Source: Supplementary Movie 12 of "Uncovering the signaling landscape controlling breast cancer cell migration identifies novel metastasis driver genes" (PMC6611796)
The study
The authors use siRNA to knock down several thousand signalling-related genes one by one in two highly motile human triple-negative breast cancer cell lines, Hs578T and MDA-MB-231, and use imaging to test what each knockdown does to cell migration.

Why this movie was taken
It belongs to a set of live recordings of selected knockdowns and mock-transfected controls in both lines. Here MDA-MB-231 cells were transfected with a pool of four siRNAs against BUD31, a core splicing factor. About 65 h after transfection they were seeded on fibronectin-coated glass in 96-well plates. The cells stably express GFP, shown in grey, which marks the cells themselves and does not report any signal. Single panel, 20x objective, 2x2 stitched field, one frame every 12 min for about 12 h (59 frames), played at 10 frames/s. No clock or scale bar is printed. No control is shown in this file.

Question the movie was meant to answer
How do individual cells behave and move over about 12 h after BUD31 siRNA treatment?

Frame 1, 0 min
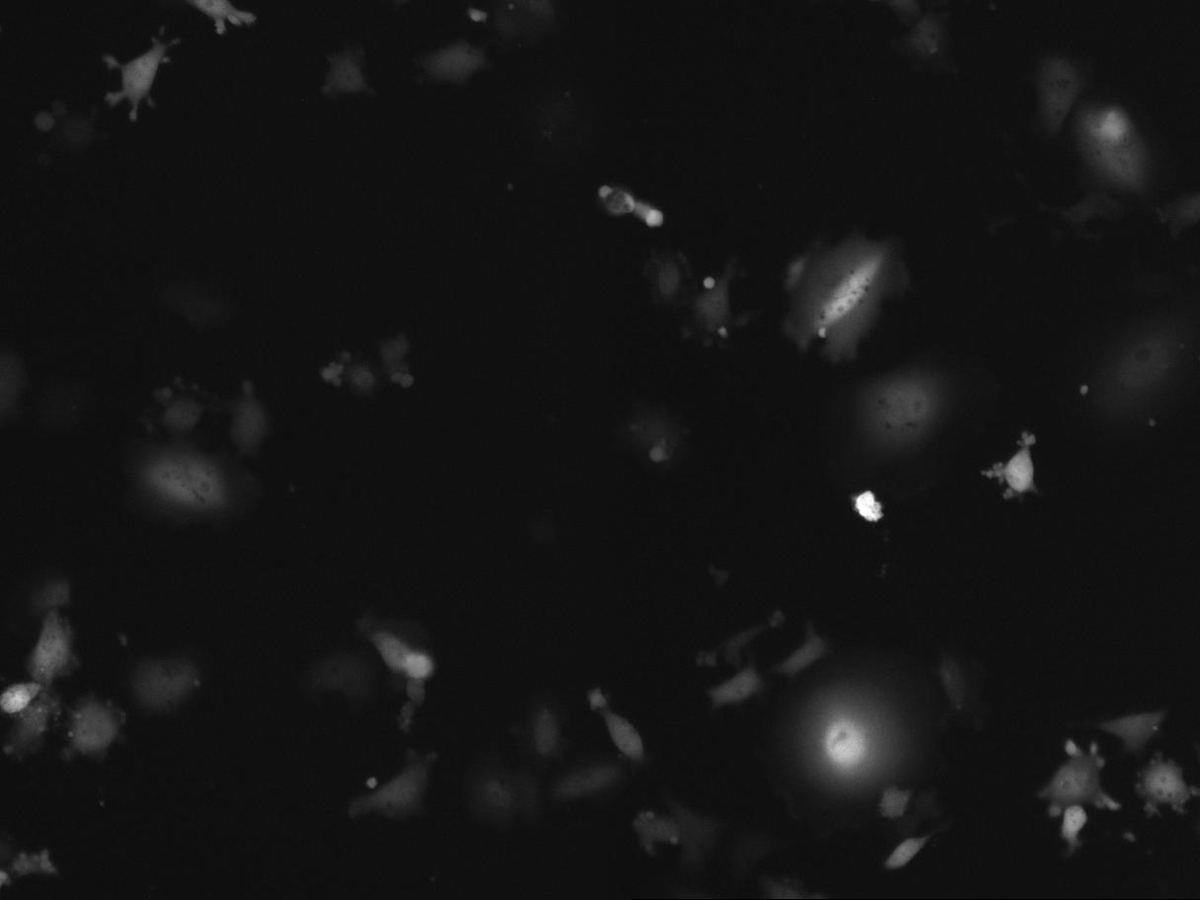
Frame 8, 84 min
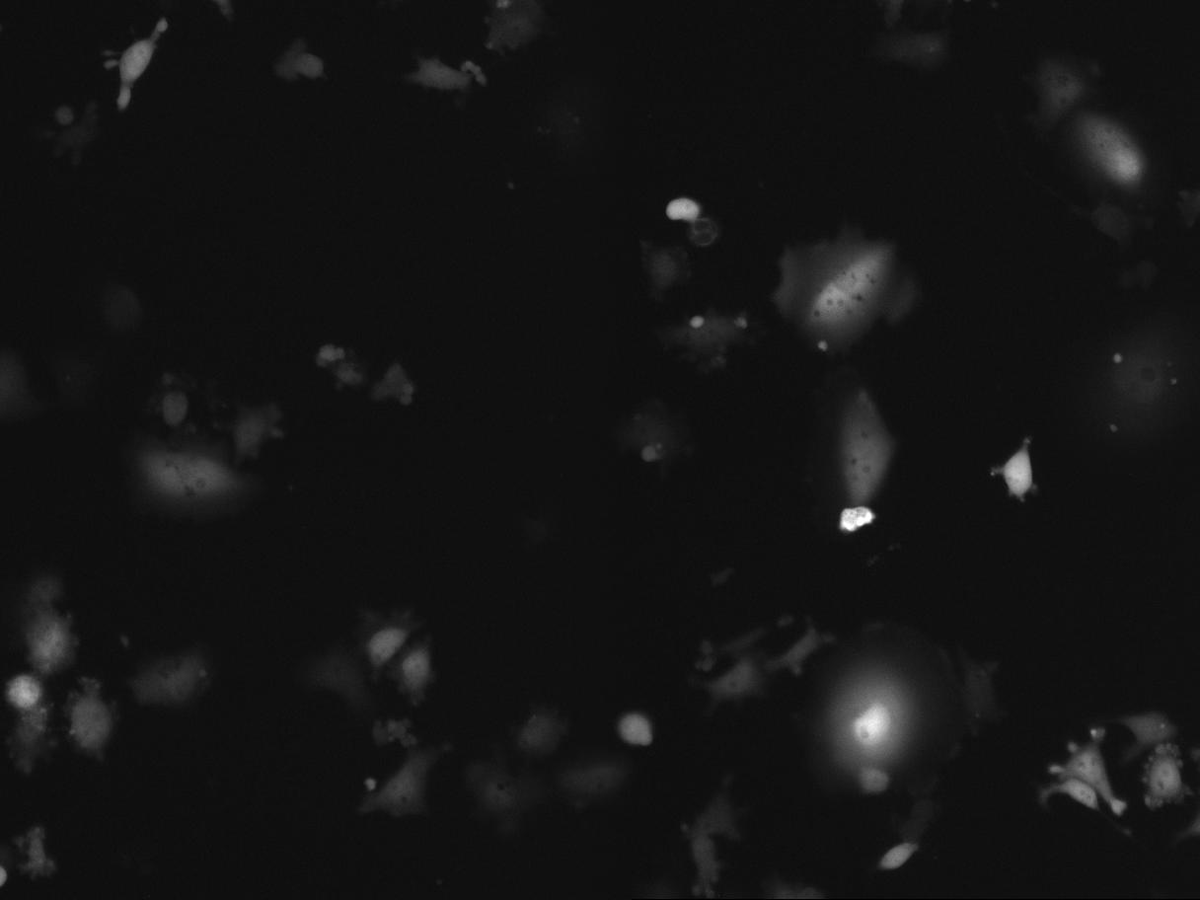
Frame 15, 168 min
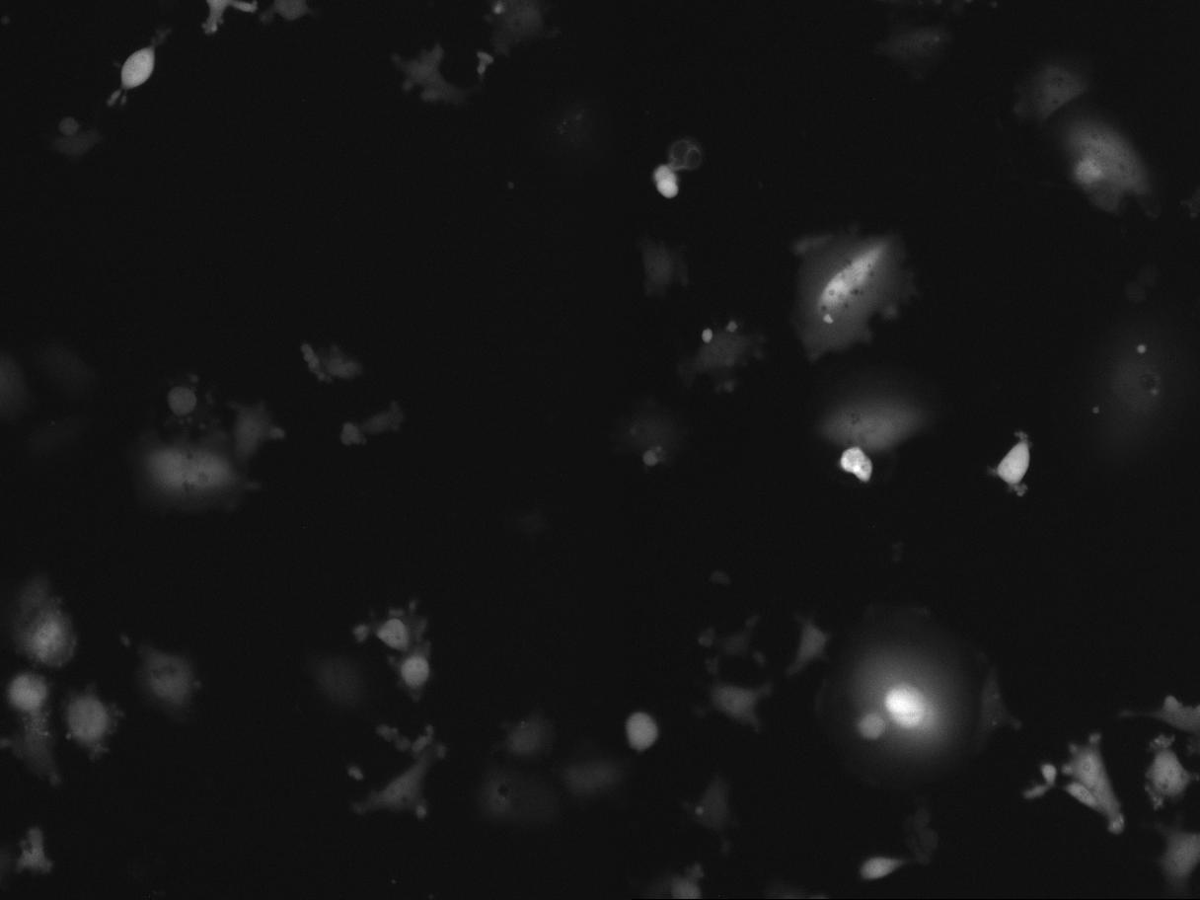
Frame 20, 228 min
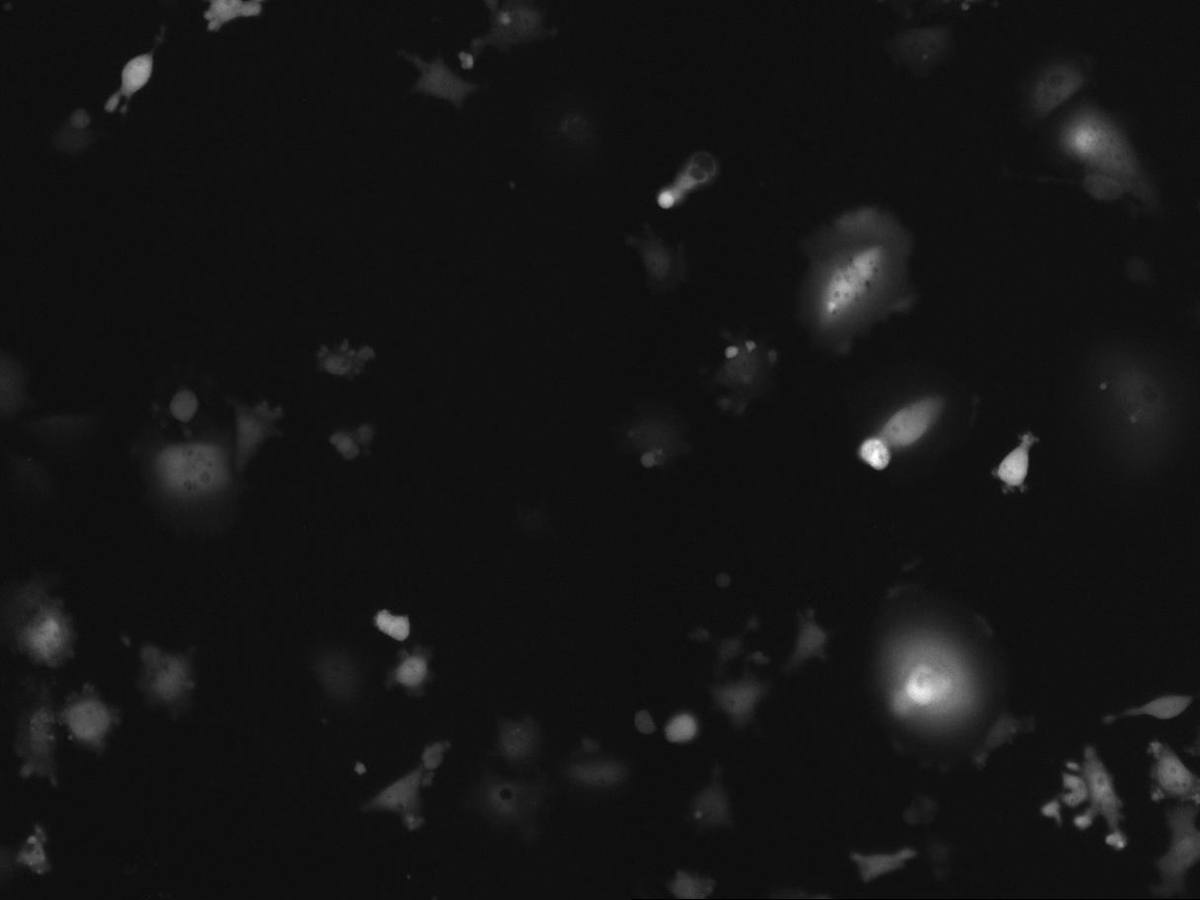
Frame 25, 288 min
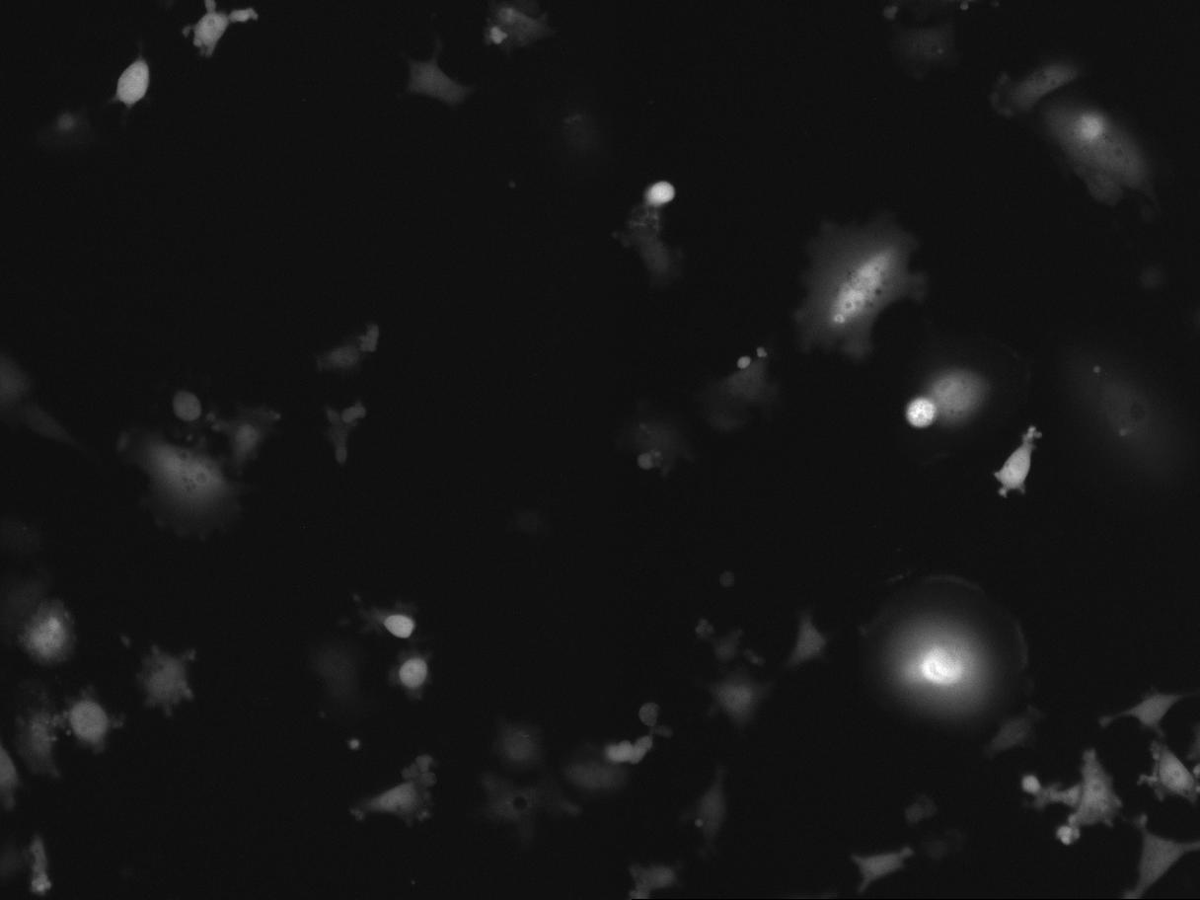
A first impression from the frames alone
A lumpy corpse-like body becomes a sphere after docking on a live cell, then loses its GFP within about three frames: possible engulfment and degradation by a tumour cell. Seen: the body is irregular and lumpy at 0-84 min, bean-shaped by 132-168 min and a granular sphere from about 252 min. This happens only after the flat cell has contacted it and begun towing it. Its edge then softens (about 408-468 min), and its GFP falls abruptly at 480-516 min while other bright cells keep theirs. The carrier does not brighten, so its contents are not shared by fusion. Established: epithelial and tumour cells can engulf dying or living neighbours, and GFP is quenched in acidic compartments. Inference: the order docking, rounding, softening, sudden loss fits enclosure followed by phagosome acidification or corpse lysis. The notes favoured simple rupture of a dead cell, which does not readily explain the earlier change from lumpy to spherical. Surface attachment followed by secondary necrosis remains a real alternative.

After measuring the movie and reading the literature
Towed dead cell rounds up, then abruptly fades
One dead-looking cancer cell dragged along by a living neighbour becomes a smooth ball and then loses its green fluorescence within about 24 minutes, more likely because its membrane leaks than because the neighbour swallows and digests it, although no test in this movie can settle that.

What cannot be tested comes first. This dataset has one GFP channel, widefield, one frame per 12 min: no permeability dye, z-stack or pH reporter. Rupture and digestion can only be weighed indirectly, on one event.

A bright, shrunken, two-lobed body lies among GFP-labelled breast cancer cells after BUD31 knockdown. A large flat cell reaches it and pulls it along; the body becomes a smooth sphere, then disappears. The first reader suspected engulfment and digestion.

The description holds. The body is lumpy for about 2.5 h, rounds between roughly 3 and 5 h (eccentricity 0.7-0.8 down to 0.3-0.5), and loses its GFP between 480 and 504 min. Its excess over the carrier falls from about 105,000 units to 40,000 to none in two steps, while carrier and neighbour stay constant. The softened edge is weaker evidence: sharpness declines gradually from the start, as defocus would give.

The engulfment reading is not supported. A faint round remnant is towed behind the carrier's bright margin in 7 of 7 frames measured, though clearly separated from it in only 2. No dark vacuole was seen in the carrier. In the BUD31 movie of the other line, a sphere held by no GFP-positive cell shows a similar loss (101,000, 83,000, 33,000, 18,000) and leaves a round ghost; so 2 of 2 losses viewed left one. That control is imperfect: another line, a slower tail, and an unlabelled neighbour is possible. A second cell beside the same carrier rounds, then blebs.

Several measurements count the other way. Rounding did follow contact. I found no uncontacted lumpy body that became round (0 of 1). Swelling was slight and early, with none before the loss. But contact was not sufficient elsewhere: with PRPF4B knockdown, 0 of 2 bodies near dim cells rounded or lost their GFP, one clearly moving with its cell.

Secondary necrosis at the carrier's margin is therefore my choice, about 75%. Published time-lapse shows blebbing followed by swelling and lysis. Engulfment with quenching stays near 15%, since MDA-MB-231 cells can take up dead cells of their own line and a thin cup would be invisible here. A membrane dye, z-stack, propidium iodide or keima would decide.

The passages read do not discuss corpse fate; Fig. 3 and Supplementary Fig. 20 treat movement and proliferation. The event is single and ordinary in kind. What BUD31 knockdown contributes is untested.

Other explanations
1. Engulfment followed by acid quenching or degradation (about 15%). For: contact precedes rounding in the one case; the body becomes blurred like the carrier; MDA-MB-231 can engulf heat-killed MDA-MB-231 cells. Against: a remnant outside the bright cytoplasm; no dark vacuole seen in the carrier after the loss (by eye); body at the margin throughout; a similar loss without a GFP-positive carrier. A thin cup of lamella cannot be excluded in widefield.
2. Engulfed, then lysed inside a sealed vacuole (about 4%). GFP should stay trapped unless also quenched; it vanished.
3. Body detached or left the focal plane (about 4%). Against: a half-bright sphere of similar size is still in place at frame 42 and a remnant follows. Identity is unproven at frames 43-44.
4. Fusion or GFP transfer (about 1%): 105k lost, carrier unchanged at about 195k.
5. Exposure, stitching or bleaching artefact (<1%): neighbours flat.
Does contact cause rounding? Untested as a cause. 1 of 1 here rounded after contact; in Movie 6, 0 of 2 bodies near dim cells rounded. Body B visibly moved about 30 px with its cell (solidity 0.92-0.95, 39k to 37k net); for body C the contact is less clear (49k to 43k).

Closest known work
Nearest for my reading, PMC5216131 (opened, passages): time-lapse macrophages bleb, then swell in secondary necrosis when DFNA5 is present. Same: blebbed or lumpy, then lytic end. Differs: cell type, drug-induced, terminal ballooning, not towed. Nothing of principle is left as new; only the towing of such a body by a tumour cell was not found described.
Nearest for the first reader's, PMC9818278 (opened, passages): MDA-MB-231 cells completely engulf heat-killed MDA-MB-231 cells in a 4 h co-incubation, fixed images. Same line and dead target; enclosure is not shown here.
PMC7822940 (opened, passages): keima tracking of pH in entotic vacuoles, including MDA-MB-231 expressing E-cadherin; the test that acid quenching would need.
PMC3409234 (opened, passages): time-lapse of LIP-expressing MDA-MB-468 engulfing live neighbours.
Abstract openings only: PMC10657445 (NINJ1 in secondary necrosis), PMC5624876 (entosis stages in adherent cells), PMC9587234 (BUD31 sustains anti-apoptotic BCL2L12 in ovarian cancer; a possible cause of death here, untested).

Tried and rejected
Detector for compact bright bodies that vanish, six movies: found the main event; hits in Movies 10 and 5 were divisions and the Movie 4 hit was cells flattening or dispersing. The stricter signal-loss version gave the main body, the Movie 10 division and the Movie 11 loss. One further Movie 11 hit (frame 9) was not viewed, so '2 of 2 losses' covers only those looked at. Both detectors miss dim bodies.
Fixed-position intensities after frame 41 were dropped because the carrier moves; carrier+body totals replace them. The frame-36 total (498k) included a merged neighbour. Movie 6 frame 57 is corrupt. Movie 6 lone body A fragmented and fell from 113k to 47k, so it is not a clean negative and does not show contact-free rounding. The dark disc beside the carrier at frames 44-47 is at background (15-16), so a gap rather than a vacuole inside GFP cytoplasm.

